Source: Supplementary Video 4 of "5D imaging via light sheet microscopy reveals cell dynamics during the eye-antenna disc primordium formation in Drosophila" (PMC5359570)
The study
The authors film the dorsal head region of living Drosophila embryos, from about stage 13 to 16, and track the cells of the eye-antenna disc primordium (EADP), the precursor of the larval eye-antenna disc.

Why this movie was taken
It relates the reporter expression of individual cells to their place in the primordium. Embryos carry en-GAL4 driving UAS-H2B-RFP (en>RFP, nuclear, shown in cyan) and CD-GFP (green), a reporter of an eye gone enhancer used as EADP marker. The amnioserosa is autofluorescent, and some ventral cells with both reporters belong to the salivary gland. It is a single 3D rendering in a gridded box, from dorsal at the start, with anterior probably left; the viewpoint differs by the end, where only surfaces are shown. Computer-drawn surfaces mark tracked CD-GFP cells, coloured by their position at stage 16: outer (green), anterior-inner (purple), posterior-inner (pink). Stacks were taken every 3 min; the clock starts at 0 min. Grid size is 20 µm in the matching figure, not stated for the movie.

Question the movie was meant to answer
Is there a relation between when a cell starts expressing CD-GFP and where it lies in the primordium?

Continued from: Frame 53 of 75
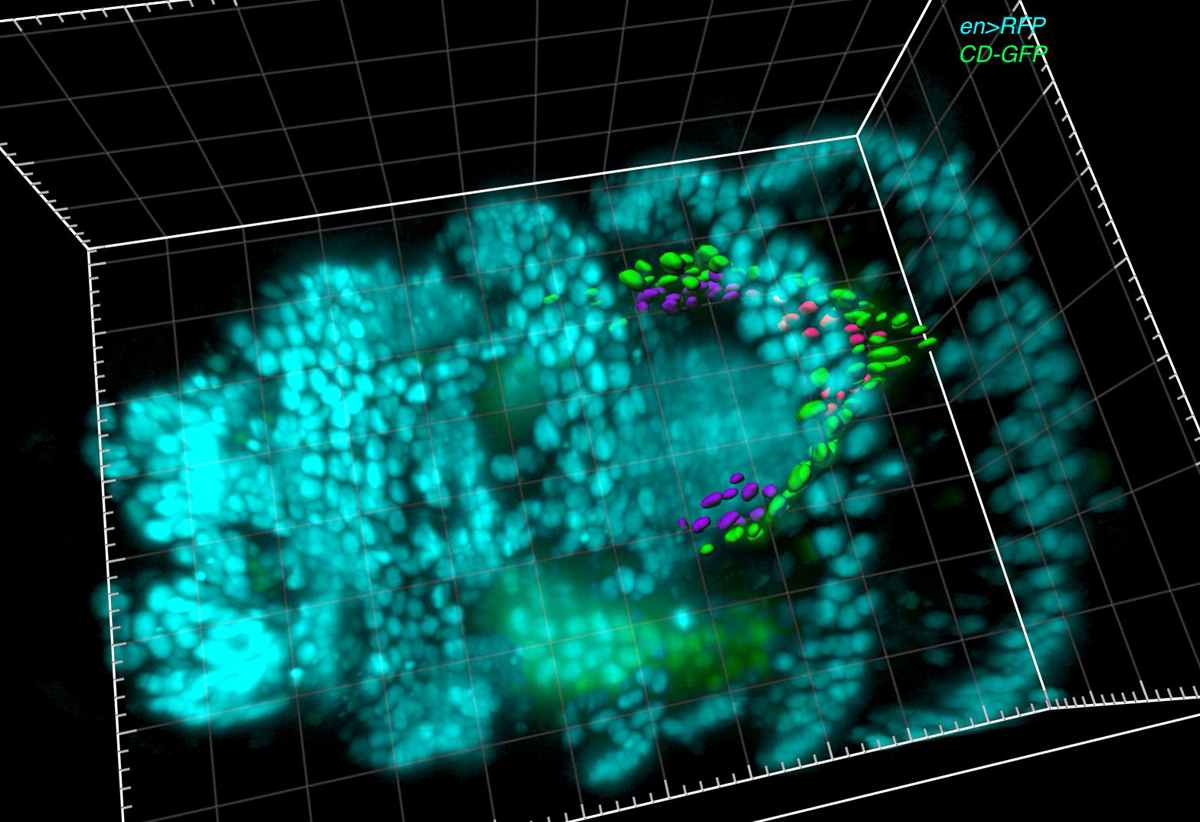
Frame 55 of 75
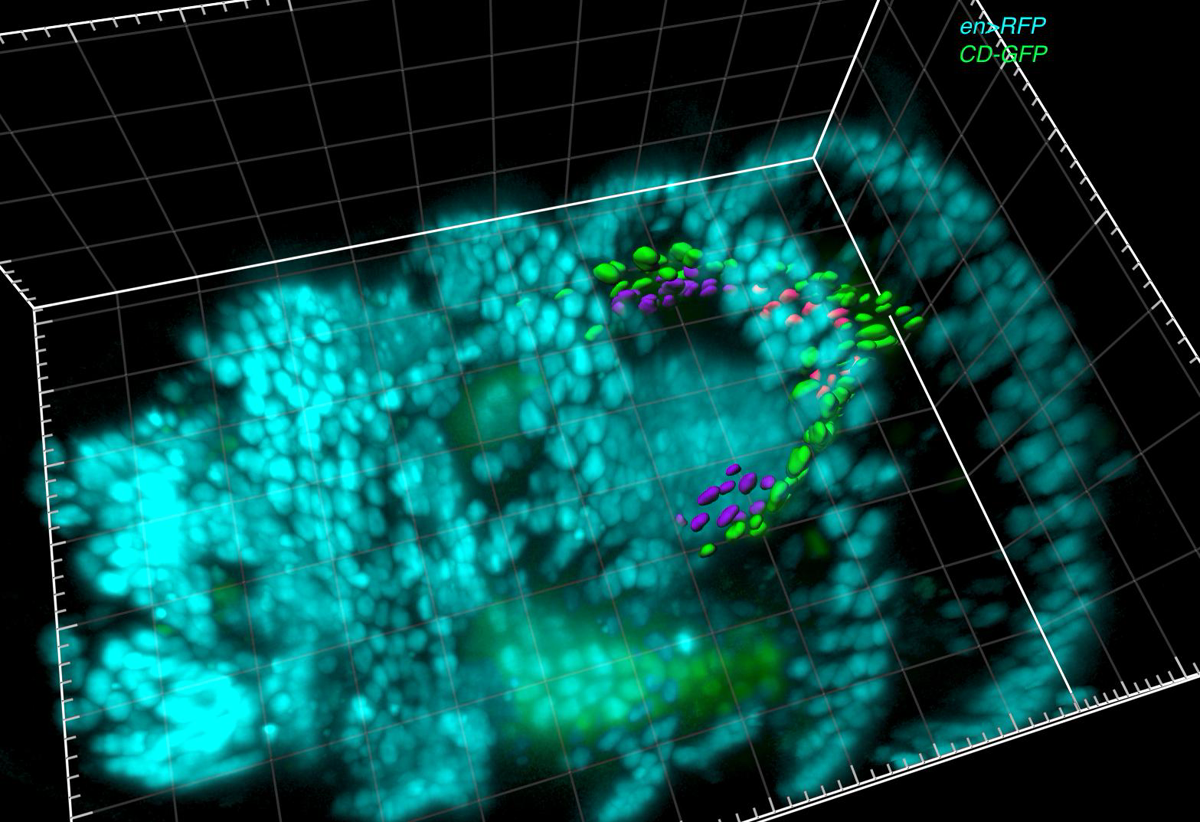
The embryo shows no further development here: every group of tracked cells keeps its place and its neighbours while the viewpoint turns, so the relation between onset and position still rests on the timed part of the movie.

The oblique view adds a little more evidence on depth. At the tip of one arm, a couple of the foremost outer cells still show only through the neighbouring en>RFP band, so the epidermis there probably lies over them. The posterior-inner cells remain interleaved with, and tinted by, the en>RFP arc, whereas most outer cells at the apex stay clear of it from this angle. The arc's nuclei are therefore close to the inner edge of the primordium, but one viewing direction cannot show which cells they actually cover.

The presumed salivary gland also looks divided: its front part carries both reporters, while its rear part shows mainly CD-GFP. The rear cells may lack Engrailed or simply have weaker RFP, and their identity is less certain.

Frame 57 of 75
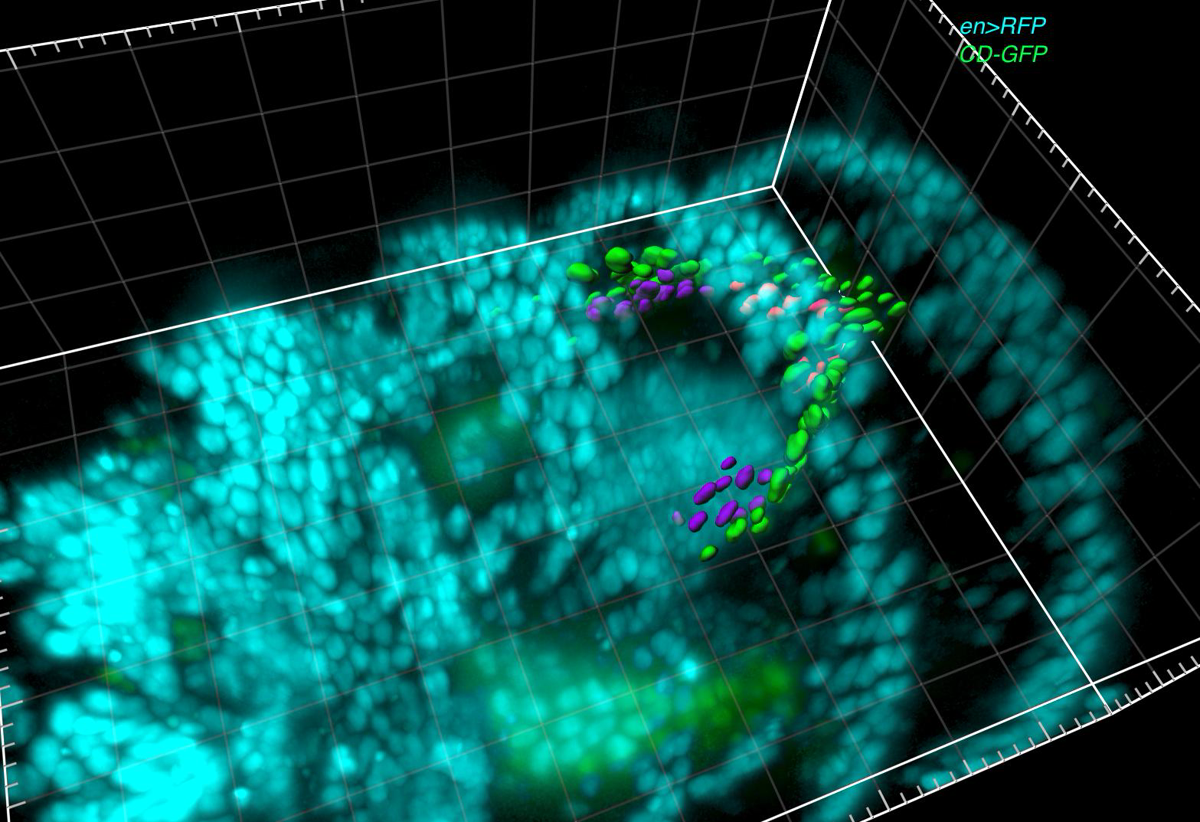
The embryo still shows no further development: the tracked cells keep their neighbours and order, and the changing overlaps come from the turning viewpoint.

The new angle extends the depth reading slightly. The foremost outer cells of the far arm are now almost hidden by the neighbouring en>RFP band, and the front anterior-inner cells there look paler, so the band's nuclei probably lie in front of both classes. Many posterior-inner cells pale in the same way behind the en>RFP arc. Anterior-inner cells of the near arm stay clear of such nuclei, but this may reflect viewing direction rather than a real difference between sides.

Small untracked CD-GFP patches also show better between the foremost en>RFP lobes. They sit well ahead of the primordium and are probably deep head cells or autofluorescence, not late-joining primordium cells.

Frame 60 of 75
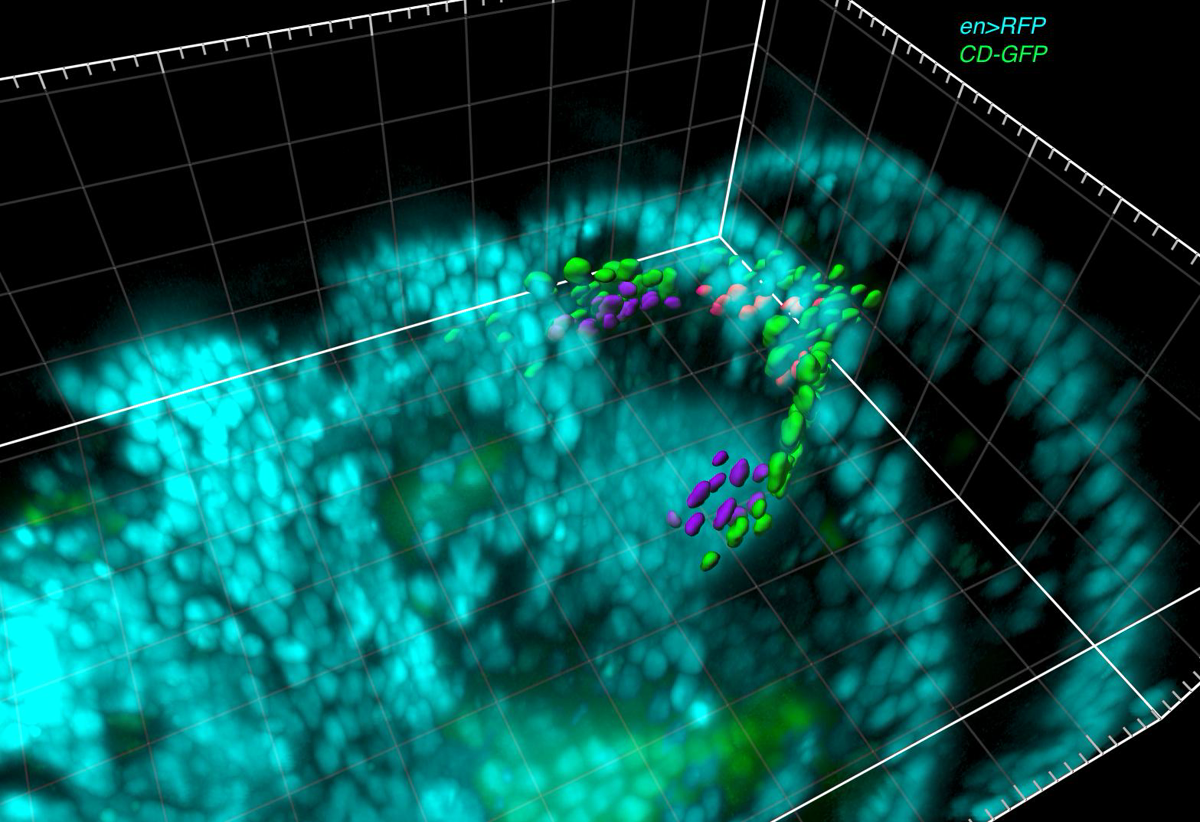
The embryo still shows no further development. The tracked cells keep their neighbours, and the same groups are seen from a lower, more oblique viewpoint, so no onset or migration can be read here.

The foremost outer cells of the far arm, almost hidden before, now show again as a few small cells scattered among the nuclei of the neighbouring en>RFP band, well ahead of the rest of the arm. They return over two or three steps of the turn, as expected if they kept their place and were only masked, which fits epidermis lying over the arm's front tip.

Several posterior-inner cells look less pale than before, so how much the en>RFP arc masks them depends on viewing direction. That arc is close to them, but it is less certain that it forms a continuous cover. In the near arm, a narrow strip of outer cells still links the apex to the broader front group of anterior-inner and outer cells.

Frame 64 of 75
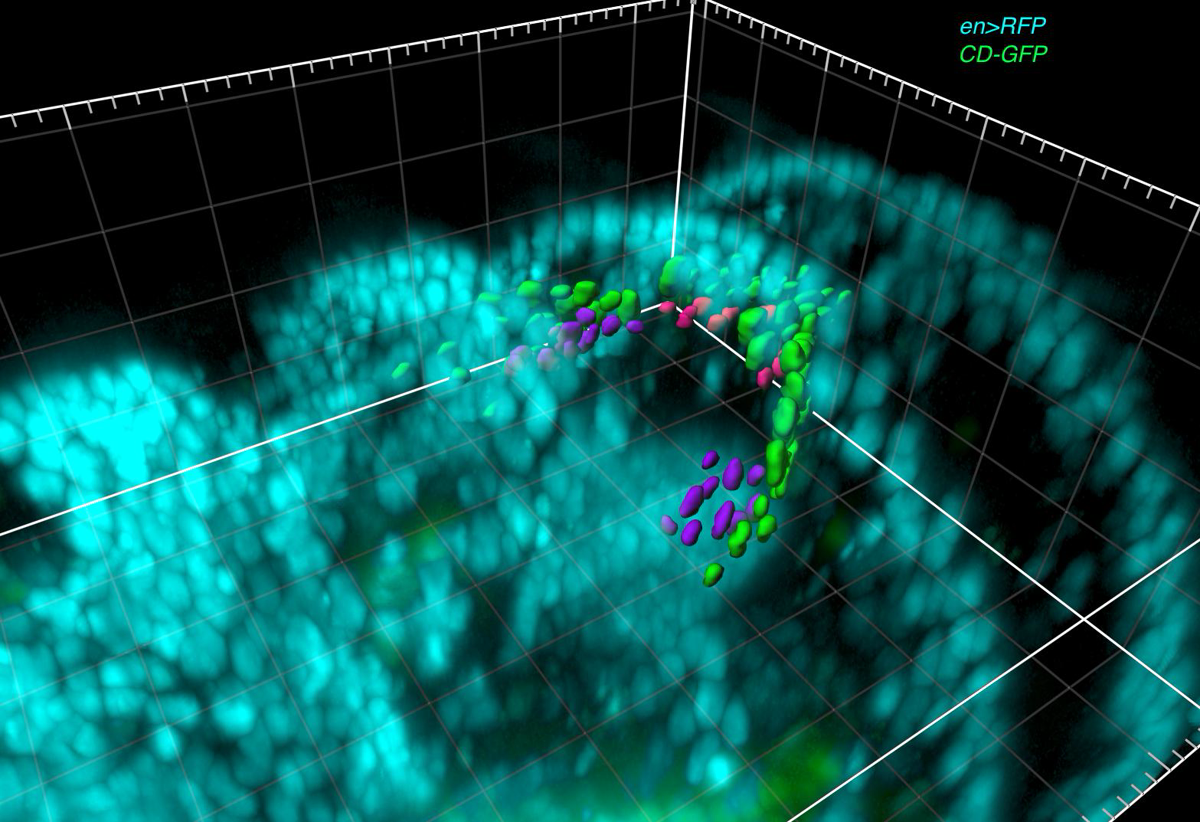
The embryo still shows no further development: the tracked cells keep their neighbours, and the steady drift of whole groups fits a turning viewpoint on one final time point. It gives no new evidence on onset order.

The lower angle does refine how the layers relate. Most posterior-inner cells now stand out clearly along the inner edge of the V, whereas many outer cells at the apex look tinted by en>RFP nuclei. The arc's nuclei therefore probably lie close to both classes, and which one they mask depends on the viewing direction. The foremost outer cells of the far arm remain scattered among en>RFP nuclei, and the front anterior-inner cells there stay pale, still consistent with epidermis covering that tip.

A dark, unlabelled space shows more clearly beneath the apex, between the arms; whether it is a lumen or simply tissue without either reporter cannot be told.

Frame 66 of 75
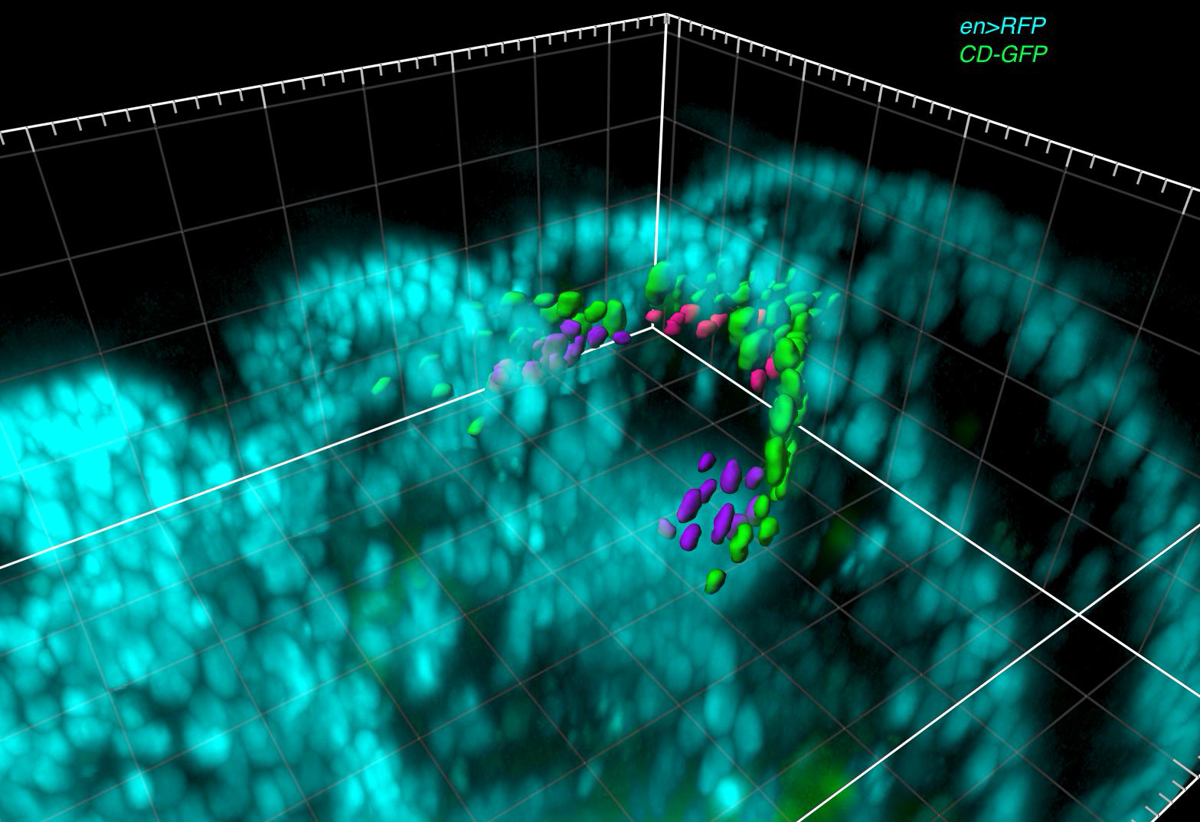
The embryo still shows no further development: tracked cells keep their neighbours and whole groups shift together, as expected for one final time point seen from a turning viewpoint. No new onset of CD-GFP can be read.

In the far arm, more of the anterior-inner cells and some outer cells behind the tip now look pale among nuclei of the neighbouring en>RFP band, while the few foremost outer cells stand out slightly more clearly. Their visibility therefore depends on the line of sight, and paleness alone cannot show which cells the epidermis covers. A cover over this tip remains likely, mainly because the dorsal ridge and then T1 were seen passing over the rows during the timed part.

The near arm's outer cells still run in a narrow file from the apex down to the broader front group of outer and anterior-inner cells. This fits a thin sheet curving around the side of the head, though foreshortening could exaggerate its narrowness.

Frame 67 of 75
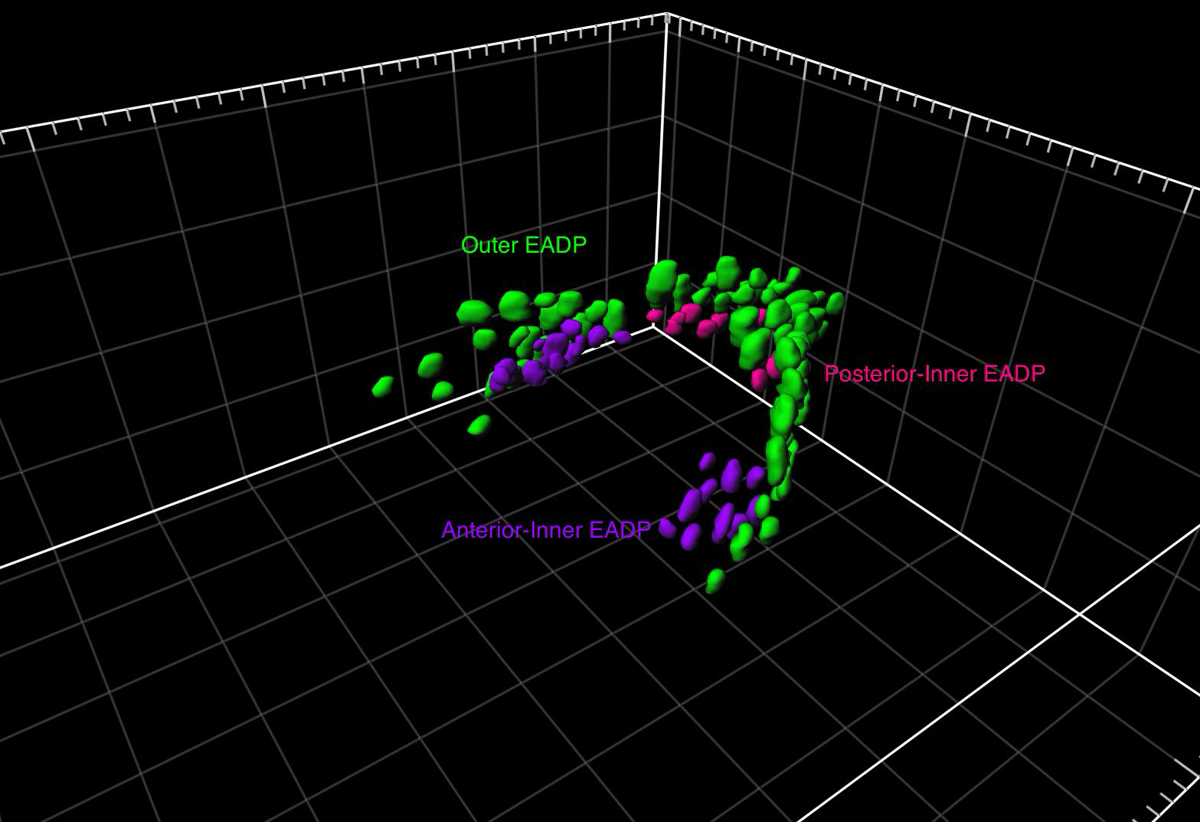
The primordium shows no new development: its cells keep their places from the same viewpoint while the reporter volumes are removed, leaving only the tracked surfaces. The larger outer cells in the far arm are therefore unmasked, not growing or newly expressing CD-GFP.

There, outer cells seen before only as slivers appear whole, and the pale front anterior-inner cells regain full strength. Neighbouring en>RFP nuclei had been hiding both classes. This fits covering epidermis, though masking along one line of sight cannot prove it. The foremost outer cells remain spaced apart, but with the intervening cells unmasked they look less detached from the rest of the arm.

The near arm's narrow file is unchanged, so masking did not create it; foreshortening still could. Outer cells thus border anterior-inner groups in each arm and posterior-inner cells near the midline. These classes were assigned by stage 16 position, so the onset order still rests on the timed part.

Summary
The eye-antenna disc primordium forms in head ectoderm as cells activate an eye gone (eyg) enhancer while dorsal closure and head involution reshape the tissue. At 0 min no primordium is recognisable and the amnioserosa is broad. By 108 min the amnioserosa's anterior end has withdrawn and en>RFP signal fills the space. A probable first tracked CD-GFP cell appears at 78 min. By 162 min about twenty cells form two oblique rows, which join at the midline into a V by about 204 min. Cell number more than doubles by 216 min and nearly doubles again by 270 min, the later additions including many inner cells. The dorsal ridge, identified from the labels of a companion recording, sweeps forward over the rows from about 138 to 174 min, and T1 follows from about 180 to 204 min. The front cells move forward until about 150 min, stall, and then shift backward beneath this epidermis, consistent with internalisation. GFP accumulation probably reports progressive enhancer activation, with a maturation delay. After 270 min the view turns around what is most likely one final time point; the surfaces alone show outer cells bordering both inner groups.

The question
Yes, as a tendency: outer cells start earlier than inner ones, but not strictly. Outer cells appear first (probably 78 min, frame 14) and predominate at 162 min (frame 28: about 15 outer, four anterior-inner, no posterior-inner). Anterior-inner cells are seen by 138 min (frame 24) and increase mainly between frames 37 and 46, from about seven to over twenty. A first posterior-inner cell is clear by 210 min (frame 36); about a dozen are seen at 270 min, most appearing after 252 min (frames 43 to 46). The classes overlap, and some outer cells join late. Frame 67 shows the final layout but no timing. The movie shows one embryo, surfaces mark detectable GFP rather than enhancer activation, and depth or masking may delay detection. Per-cell onset times from several embryos would settle it.

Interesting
The first tracked cell moves forward by about two grid squares up to 150 min, and the rows' front ends turn back once the dorsal ridge has reached them, so primordium and overlying epidermis then move in opposite directions. The advancing ridge may push the primordium inward, or both may belong to one fold. I am fairly sure of the motion, less of the mechanism. Membrane-labelled cross-sections and laser ablation of the ridge would test it.

Outer cells do not switch on together: one row fills in earlier, and some cells at the front of one arm join late. Local signals may set onset within this class, but left-right detection differences could mimic part of this. Confidence is moderate to low. An MS2 reporter of the enhancer, imaged equally on both sides in several embryos, would test it.

The amnioserosa's anterior cluster withdraws largely intact, fastest at about 72 to 102 min, before most CD-GFP cells appear. Active retraction could help clear the dorsal head, though covering or sinking remains possible. Confidence is moderate. Cutting the strand and tracking membrane-labelled amnioserosa cells would distinguish these.

